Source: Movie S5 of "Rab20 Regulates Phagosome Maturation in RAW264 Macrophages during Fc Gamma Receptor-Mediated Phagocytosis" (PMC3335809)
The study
The authors film live RAW264 mouse macrophages taking up sheep red blood cells coated with IgG (IgG-Es), and test what the small GTPase Rab20 does during this process.

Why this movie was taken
It compares a cell expressing Rab20-T19N, a mutant locked in the GDP-bound form (upper cell), with a cell not expressing it (lower cell) in the same field. Three labelled panels show the same field: left, GFP-Rab20-T19N, which reports the mutant protein; middle, phase contrast, showing the cells and IgG-Es; right, CFP-Lamp1, a marker of late endosomes and lysosomes. Fluorescence is shown in grey, by epifluorescence microscopy. Images were taken every 10 s; no clock or scale bar is visible in the first and last frames. In the last frame the Lamp1 panel carries a red arrow at the upper cell and a white arrow at the lower cell; the movie caption does not explain them.

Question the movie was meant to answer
Where is Lamp1 over time as each cell meets IgG-Es, and does this differ between the cell with Rab20-T19N and the cell without it?

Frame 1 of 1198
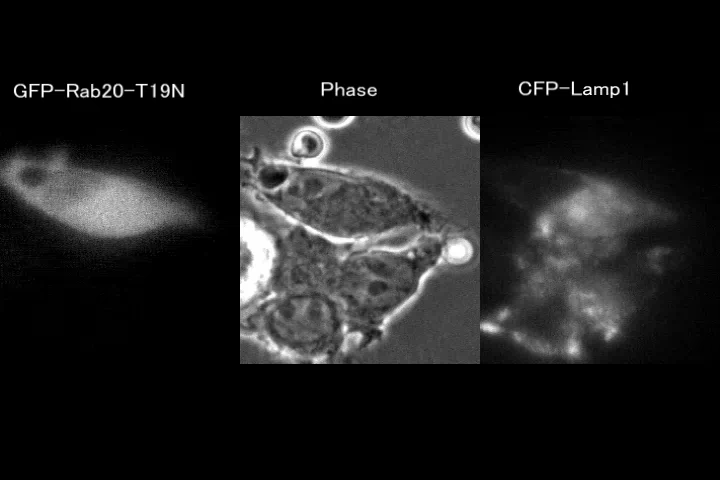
These RAW264 macrophages carry Fc gamma receptors, which bind the IgG coat on red cells and drive actin-based engulfment. In macrophages generally, the new phagosome then exchanges membrane with early endosomes and later fuses with late endosomes and lysosomes, gaining Lamp1 and becoming acidic and degradative. Rab GTPases steer these steps, working on membranes in their GTP-bound form. Rab20-T19N is held in the GDP form and may interfere with endogenous Rab20, so the experiment asks whether phagosomes in the expressing cell acquire Lamp1 as they do in its non-expressing neighbour.

At the start, only the upper, spindle-shaped cell makes detectable GFP-Rab20-T19N. The mutant fills the cell diffusely without marking clear organelles, as expected of a mainly cytosolic, inactive Rab. Both cells express CFP-Lamp1, and so, probably, does a third cell packed against the lower one, given its own nucleus and the cleft between them. The brightest Lamp1 clumps surround that third nucleus; the lower cell has dimmer puncta and a small cluster just inside its IgG-E. The upper cell's Lamp1 is hazier, around a bright central spot, partly because epifluorescence blurs thick regions.

An IgG-E touches the upper cell's outer edge, and another sits at the lower cell's margin. A phase-dark body at one end of the upper cell excludes GFP and is probably an IgG-E already taken in; it has no obvious Lamp1 rim, but its age is unknown.

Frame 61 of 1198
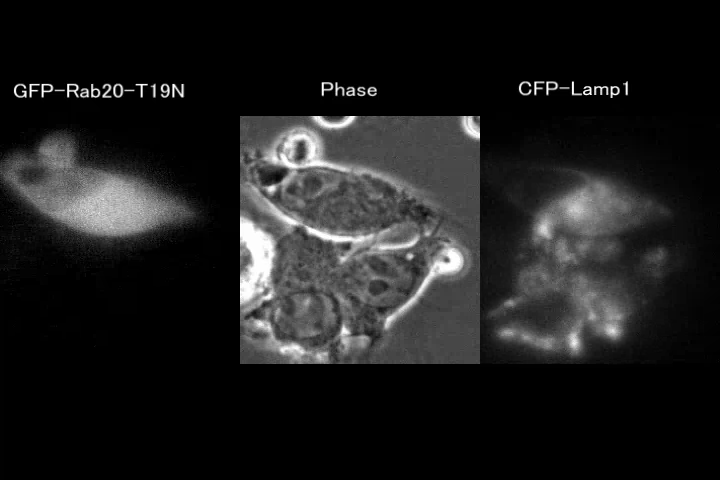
The upper cell is extending a phagocytic cup around its IgG-E, probably as Fc receptors engage the IgG coat step by step and local actin assembly pushes membrane up the particle. GFP-Rab20-T19N serves here as a cytoplasmic tracer: a small nub at the red cell's base grows steadily into a rounded lobe overlying most of it. The mutant therefore does not prevent this cell from binding and beginning to engulf its target. The lobe shows no mutant-enriched rim, and because epifluorescence blurs depth, it cannot show whether the cup has sealed.

The lower cell's IgG-E shifts slightly inward along the margin and changes in phase appearance, which could be early uptake or just tilting of the red cell.

Lamp1 has not gathered around either particle, as expected before closure. Lamp1 compartments in the lower cell keep shifting, consistent with ongoing organelle traffic, while the upper cell's older dark body still lacks a clear Lamp1 rim.

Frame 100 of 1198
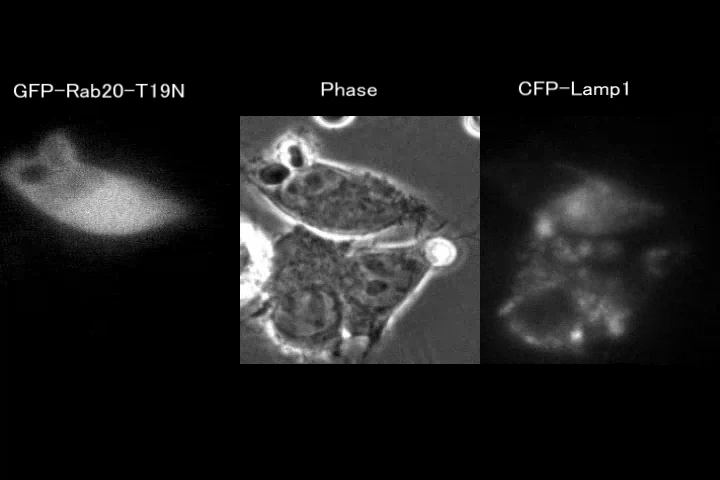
The upper cell's cup has moved from holding its IgG-E to squeezing or drawing it in. The GFP-filled lobe stays rounded for most of the interval, then late and quickly narrows to a tapered collar against the cell body, while the red cell changes from a broad disc to a compact, phase-dark, elongated body. Actin and myosin contraction around the particle could do this, though a slight focus shift may exaggerate it. Rab20-T19N has not stalled engulfment so far, but closure is still unproven.

The lower cell's IgG-E edges inward and becomes a rounder, uniformly bright sphere, losing its central dark spot. It probably tilted or swelled, perhaps under early membrane pulling, and it still projects from the margin.

Lamp1 encircles neither particle. The small Lamp1 cluster just inside the lower cell's particle was there before, so it is not evidence of recruitment. The older dark body still has no clear rim. Overall Lamp1 dimming may reflect bleaching or focus.

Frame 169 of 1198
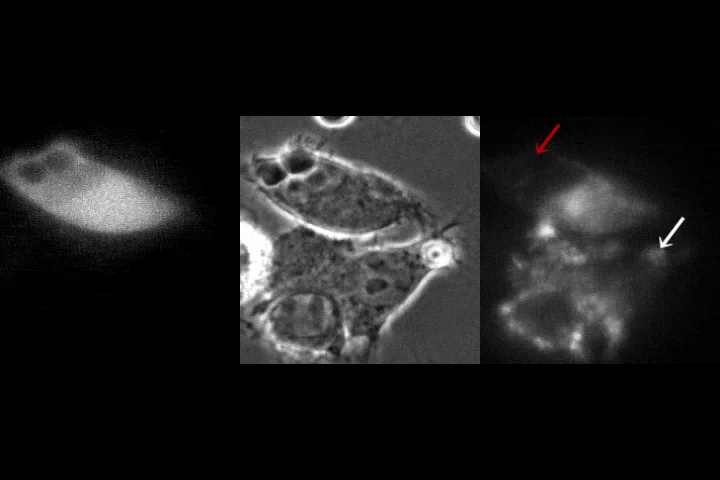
The upper cell has probably finished engulfing its IgG-E: the particle sinks from the projecting cup into the cell outline, ending as a rounded, phase-dark body beside the older one. GFP-Rab20-T19N now borders a dark hollow at this site, as expected when cytoplasm wraps a particle, and the cup flattens into the cell edge. Fine ruffles or filopodia remain active above it. The mutant has thus not blocked uptake here, though sealing itself cannot be seen.

The new compartment, marked by the red arrow, shows no Lamp1 rim. If sealed, it may simply be too young for lysosomal fusion, so a maturation defect cannot yet be inferred.

The lower cell's IgG-E remains bright at the margin and regains its dark centre, making tilt or focus likelier than swelling for its earlier change. The pre-existing Lamp1 cluster on its inner side becomes a compact patch (white arrow), perhaps lysosomes shifting nearby, but forms no ring around it.

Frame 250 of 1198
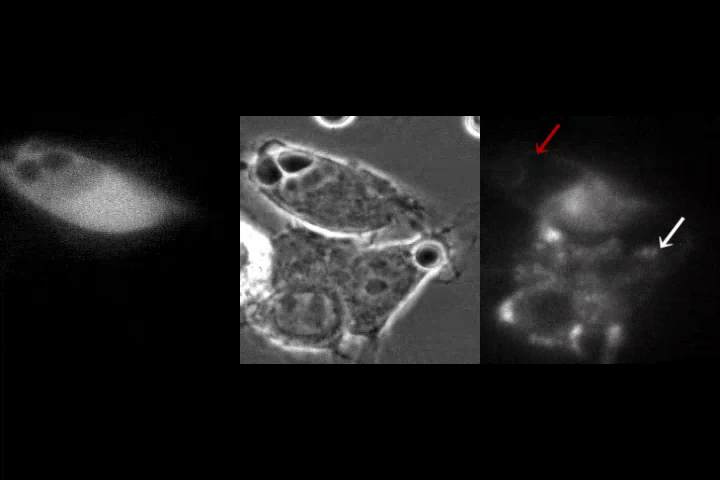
The lower cell now appears to be engulfing its IgG-E. The particle switches abruptly from phase-bright to phase-dark midway through the interval and stays dark, while free red cells nearby remain bright, so a general focus shift is unlikely. The upper cell's target darkened similarly during uptake. Thin filopodia and a faint veil of membrane fan out on the particle's outer side, probably driven by actin around the cup, though sealing is not visible. Lamp1 still lies as a short patch on the particle's inner side, without forming a ring.

In the upper cell, ruffling over the new phagosome subsides into a smooth edge, supporting completed uptake, and both GFP-excluding hollows persist. The newer one stays Lamp1-dark. The older one gains a faint Lamp1 arc on the side facing its neighbour, which strengthens slightly through the interval, so late endosomal or lysosomal membrane may be reaching it despite the mutant.

In the adjoining third cell, Lamp1 compartments gather from separate puncta into a bright clump beside the nucleus, probably by clustering along microtubules, with no evident link to either phagosome.

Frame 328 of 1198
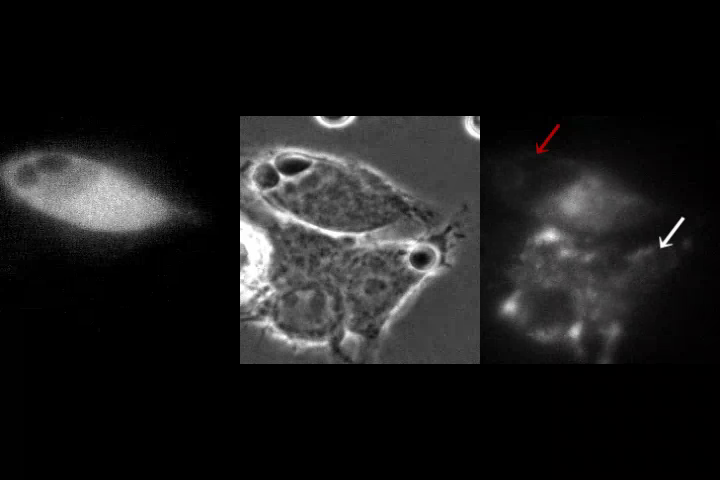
The lower cell is still working on its IgG-E at the margin, while the upper cell's two compartments stay internal. Around the lower particle, fine protrusions lengthen and branch on the outer side, consistent with continued actin-driven membrane extension. The red cell stays dark and shifts slightly inward, but its bright phase halo and marginal position leave closure unproven. Lamp1 near it loosens from a compact patch into a short, dim streak on the inner side, with a faint spot among the outer protrusions. Lysosomes may be moving close by, but there is no ring that would show fusion.

In the upper cell, the last small GFP-filled ruffle at the tip retracts, leaving a smooth, rounded end with cytoplasm bordering both hollows. This strengthens the case for completed uptake. The older compartment's Lamp1 arc extends into a faint, nearly closed rim late in the interval. GFP shows no matching rim, so this is probably Lamp1 delivered by fusion; Rab20-T19N has therefore not abolished delivery in this cell, though the compartment's unknown age means its speed cannot be judged. The newer hollow remains Lamp1-dark. That could reflect slowed maturation, but with no ring around the lower cell's particle either, the comparison that matters has not yet opened.

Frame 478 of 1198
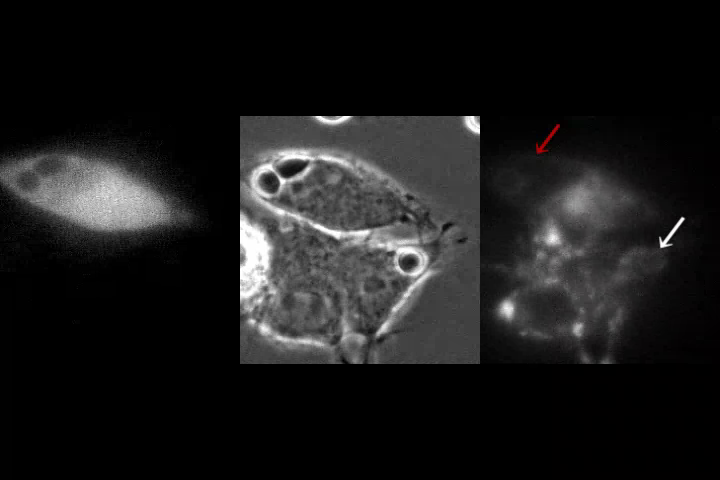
The lower cell has now drawn its IgG-E in from the margin and has begun to surround it with Lamp1. The particle moves steadily inward, by about its own dark diameter, the fine protrusions outside it shorten and thin out, and cell edge now extends beyond it. This is what would be expected if actin extension gives way to inward transport once the cup closes, though sealing itself cannot be seen.

Lamp1 joins it early: the inner streak bends over the particle near frame 350 while a second faint arc appears on the outer side, and by about 440 to 478 the two form a thin, hazy, nearly complete rim. Late endosomes or lysosomes are therefore probably fusing with the phagosome about four minutes after the red cell darkened, counting roughly one second per movie frame. Some blurred membrane above or below it may add to the signal.

In the upper cell, both GFP-excluding hollows persist. The older one keeps its faint but now complete Lamp1 rim. The newer one, enclosed for about five minutes, stays darker in Lamp1 than its surroundings. A difference between the two young phagosomes is now visible, consistent with inactive Rab20 slowing fusion. A pale vacuole becomes clearer near the newer phagosome, its identity unknown. In the third cell, the Lamp1 arc near the upper cell compacts into a bright cluster.

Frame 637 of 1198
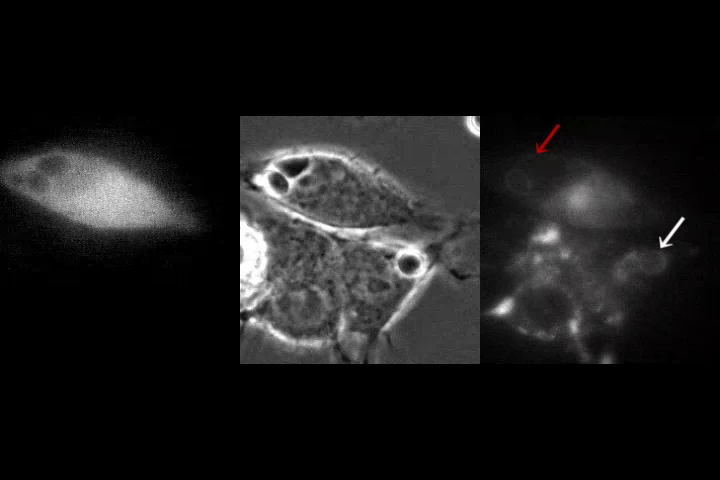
The lower cell's phagosome strengthens its Lamp1 rim, so late endosomes or lysosomes are probably continuing to fuse with it. The thin rim closes around the IgG-E early in the interval, becomes more distinct and persists (white arrow). Lamp1-positive membrane stays bunched on its inner side, perhaps supplying further fusion. The particle itself stays dark and barely moves, so the membrane around it changes while transport has largely stopped. This supports a closed phagosome.

In the upper cell, the newer phagosome (red arrow) still lacks a convincing closed Lamp1 rim, although it was taken in earlier. This is consistent with inactive Rab20 delaying fusion, though low Lamp1 signal in this region could hide a weak rim. The older compartment narrows and its complete Lamp1 rim brightens toward the end, so fusion is probably going on in the same cell and the mutant slows Lamp1 acquisition at most. Beside the older compartment, a small phase-bright body that excludes GFP appears at the cell tip late in the interval, probably a fluid-filled vacuole such as a macropinosome.

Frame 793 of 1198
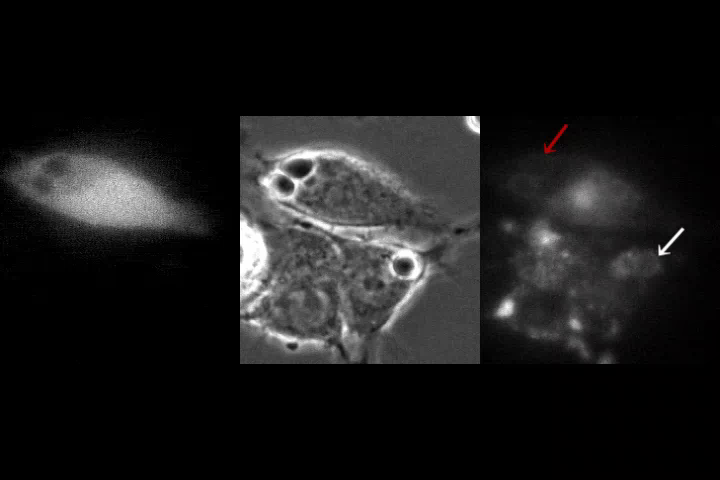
The lower cell's phagosome keeps its Lamp1, so fusion with late endosomes or lysosomes looks sustained rather than a brief contact. A Lamp1 rim surrounds the IgG-E throughout the interval, with Lamp1-positive membrane still packed on its inner side. The rim looks more mottled in the last images but is still there, so Lamp1 is neither lost nor clearly redistributed. The particle edges slightly inward and stays dark and intact, with no visible digestion yet.

In the upper cell, the newer phagosome still has no convincing closed Lamp1 rim, about ten minutes after it was enclosed. The older compartment keeps its complete rim at about the same strength. One cell thus holds a Lamp1-positive and a Lamp1-poor phagosome side by side, which argues for delayed acquisition by the younger one rather than a general block, although one pair of cells with unequal Lamp1 patterns cannot prove that the mutant is the cause. Both compartments remain GFP-excluding, and the newer one relaxes from an angular to a more rounded shape, perhaps as crowding or membrane tension changes. The phase-bright vacuole at the tip becomes less distinct.

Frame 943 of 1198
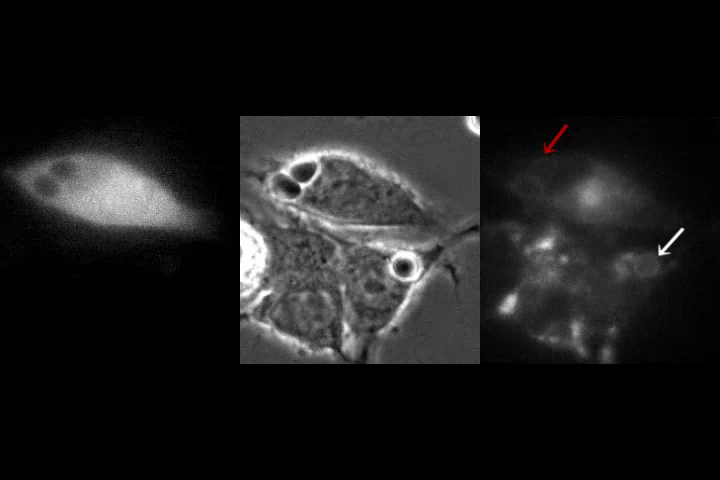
The upper cell's newer phagosome now begins to show Lamp1, about eleven minutes after it was enclosed. From roughly frame 830 a very faint outline forms around it, fades near 890 and returns by 923 to 943, so late endosomal or lysosomal membrane is probably reaching it at last. The signal is close to the haze of the region, so onset is approximate. The lower cell's particle had a nearly complete rim about four minutes after darkening, so the contrast is mainly one of delay.

The older compartment keeps its complete rim and changes from a small oval to a broader one in the second half, while the newer one beside it narrows. The older GFP-excluding hollow broadens too, so the compartment has probably swelled or the red cell inside has turned, pressing on its neighbour.

The lower cell's phagosome holds its Lamp1 rim throughout, with Lamp1-positive membrane still packed on the inner side. By the end, the signal also looks hazier across the particle, perhaps from membrane above or below it. The red cell stays dark, round and nearly stationary, so digestion is not yet evident.

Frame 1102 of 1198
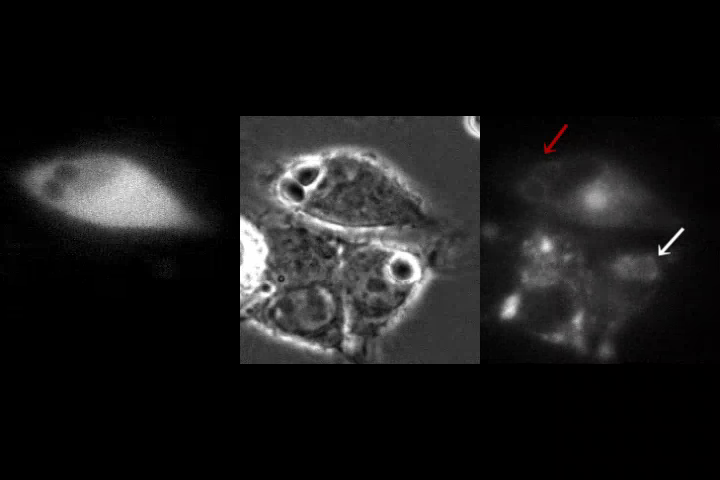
The upper cell's newer phagosome consolidates its Lamp1 rim: the faint, intermittent outline becomes steady and encloses most of the red cell by about 1040 to 1080, beside the older compartment's brighter rim. Late endosomal or lysosomal fusion is therefore probably under way there, some fifteen minutes after uptake, so Rab20-T19N has not prevented it. The rim stays much weaker than the lower cell's.

The lower cell's phagosome gains further Lamp1. Its rim intensifies, and the gap between it and the inner cluster fills in, so the two gradually blend into one compact, mottled patch over the IgG-E. Lamp1-positive membrane may be packing more closely around, above and below the phagosome. The red cell remains dark and round, without visible breakdown, so Lamp1 delivery has not produced obvious digestion. The slender process beyond it shortens.

The upper cell gradually draws in the end that holds its phagosomes, probably by actomyosin contraction, carrying them toward the cell body by about one phagosome radius, while its other end hardly moves. GFP-Rab20-T19N thins beside the newer phagosome, where something is displacing cytoplasm, perhaps the nucleus or a vacuole.

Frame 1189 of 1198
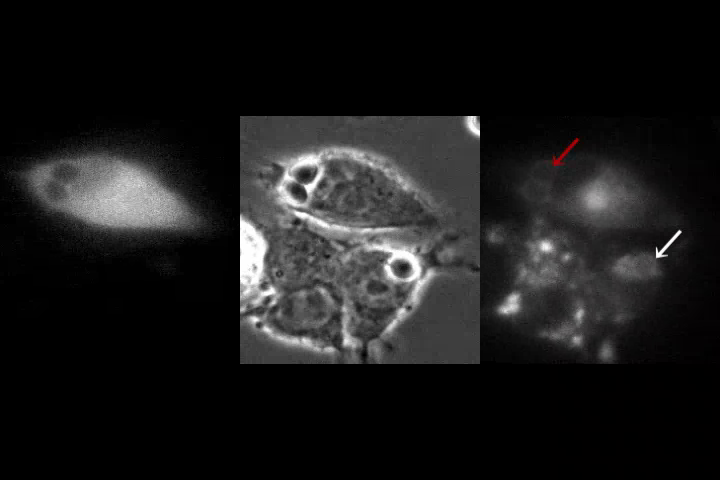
The movie ends with Lamp1 around all three phagosomes, but unequally. In the lower cell, Lamp1 stays as a compact, mottled patch over the IgG-E and its inner side, so the late endosomal or lysosomal membrane it gained appears to be retained. The red cell remains dark, round and nearly stationary, so digestion is still not visible.

In the upper cell, faint adjoining Lamp1 rims persist around both phagosomes, including the newer one, with the older one's still the brighter. Both remain roughly half as strong as the lower cell's or less. GFP-Rab20-T19N shows no matching rim, so bleed-through of the mutant's signal is an unlikely source. Inactive Rab20 may therefore delay or reduce Lamp1 acquisition without abolishing it, although the lower overall Lamp1 signal in this part of the cell could look similar.

The lower and third cells stay apart: a narrow bright seam remains between their nuclei, while the wedge at its open end shrinks a little, as expected if their margins are spreading toward each other.

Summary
Macrophage Fc gamma receptors bind IgG-coated red cells and trigger actin-driven cups. The closed phagosome then matures by fusing with endosomes and Lamp1-bearing late endosomes or lysosomes. The file holds 121 distinct images, each shown for about ten movie frames; at the stated 10 s interval, one movie frame is about 1 s and the whole movie about 20 min.

The upper cell, with diffuse GFP-Rab20-T19N, already held one probable phagosome. It cupped a second IgG-E by frame 61, squeezed it around 100 and had probably internalised it by 169 (about 3 min). The lower cell's IgG-E turned phase-dark near 200 and was drawn in by 478. Lamp1 there went from a nearby patch to arcs on both sides near 350 and a thin, nearly complete rim by about 440 to 478, which strengthened to the end and became a mottled patch after 943. The upper cell's older phagosome gained a faint arc by about 240 and a nearly closed rim by about 320, which also strengthened. Its newer phagosome stayed Lamp1-poor until a very faint outline formed from about 830, steady by about 1040. None of the ingested red cells visibly broke down. The bright perinuclear Lamp1 clumps probably belong to a third, neighbouring cell.

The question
This movie answers it partly. In the lower cell, Lamp1 lies beside the IgG-E before uptake (169), nearly encircles it by about 478, roughly four minutes after it darkened, and surrounds or covers it through 637, 793 and 1189. In the Rab20-T19N cell, most Lamp1 stays in the cell body, and the newer phagosome has no convincing rim at 169, 478 or 793, despite its earlier uptake. It gains a faint one only after about 11 min, and at the end this is still less than half as strong as the lower cell's. The difference is therefore one of delay and amount, not absence: the older phagosome in the same cell carries a complete rim. This points to slowed Lamp1 acquisition after successful engulfment. Causation remains uncertain: this is one pair of cells, sealing is unseen, and uneven Lamp1, blur and haze could hide weak rims. Other work disagrees on direction: in live RAW264.7 cells given IgG beads, Rab20-T19N sped up early acidification and delivery from late endocytic organelles, and its authors noted reports of reduced maturation in fixed cells (PMC4004979).

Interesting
1. Lamp1 compartments sat beside the lower cell's IgG-E before it was drawn in (169), and the rim later grew partly from that side (350 to 478). Lysosomes may gather at the cup and so speed later fusion, or this may be chance. Low confidence: the patch was there at frame 1. Compare lysosome positions near bound IgG-Es and uncoated beads, with and without microtubule disruption.

2. The upper cell's two phagosomes sit side by side yet gain Lamp1 at very different times (rims near 320 and after 830), while its main Lamp1 pool stays as a central spot, present from frame 1, with a surrounding haze that thins modestly. Phagosome age may matter, with inactive Rab20 slowing an early step that each phagosome must complete before lysosomes can fuse; central holding of lysosomes alone would not separate two neighbours. Low to moderate confidence, because the older one's uptake was not filmed. Time many phagosomes from closure by confocal microscopy in cells expressing mutant, wild-type or GFP alone, with an early endosome marker.

3. Both IgG-Es darkened in phase during engulfment, while free red cells stayed bright. Darkening may report compression, shape change or partial haemoglobin loss. Moderate confidence that it accompanies uptake; the cause is unknown. Image it with a membrane marker, a closure probe and a fluorescent dye loaded into the red cells.

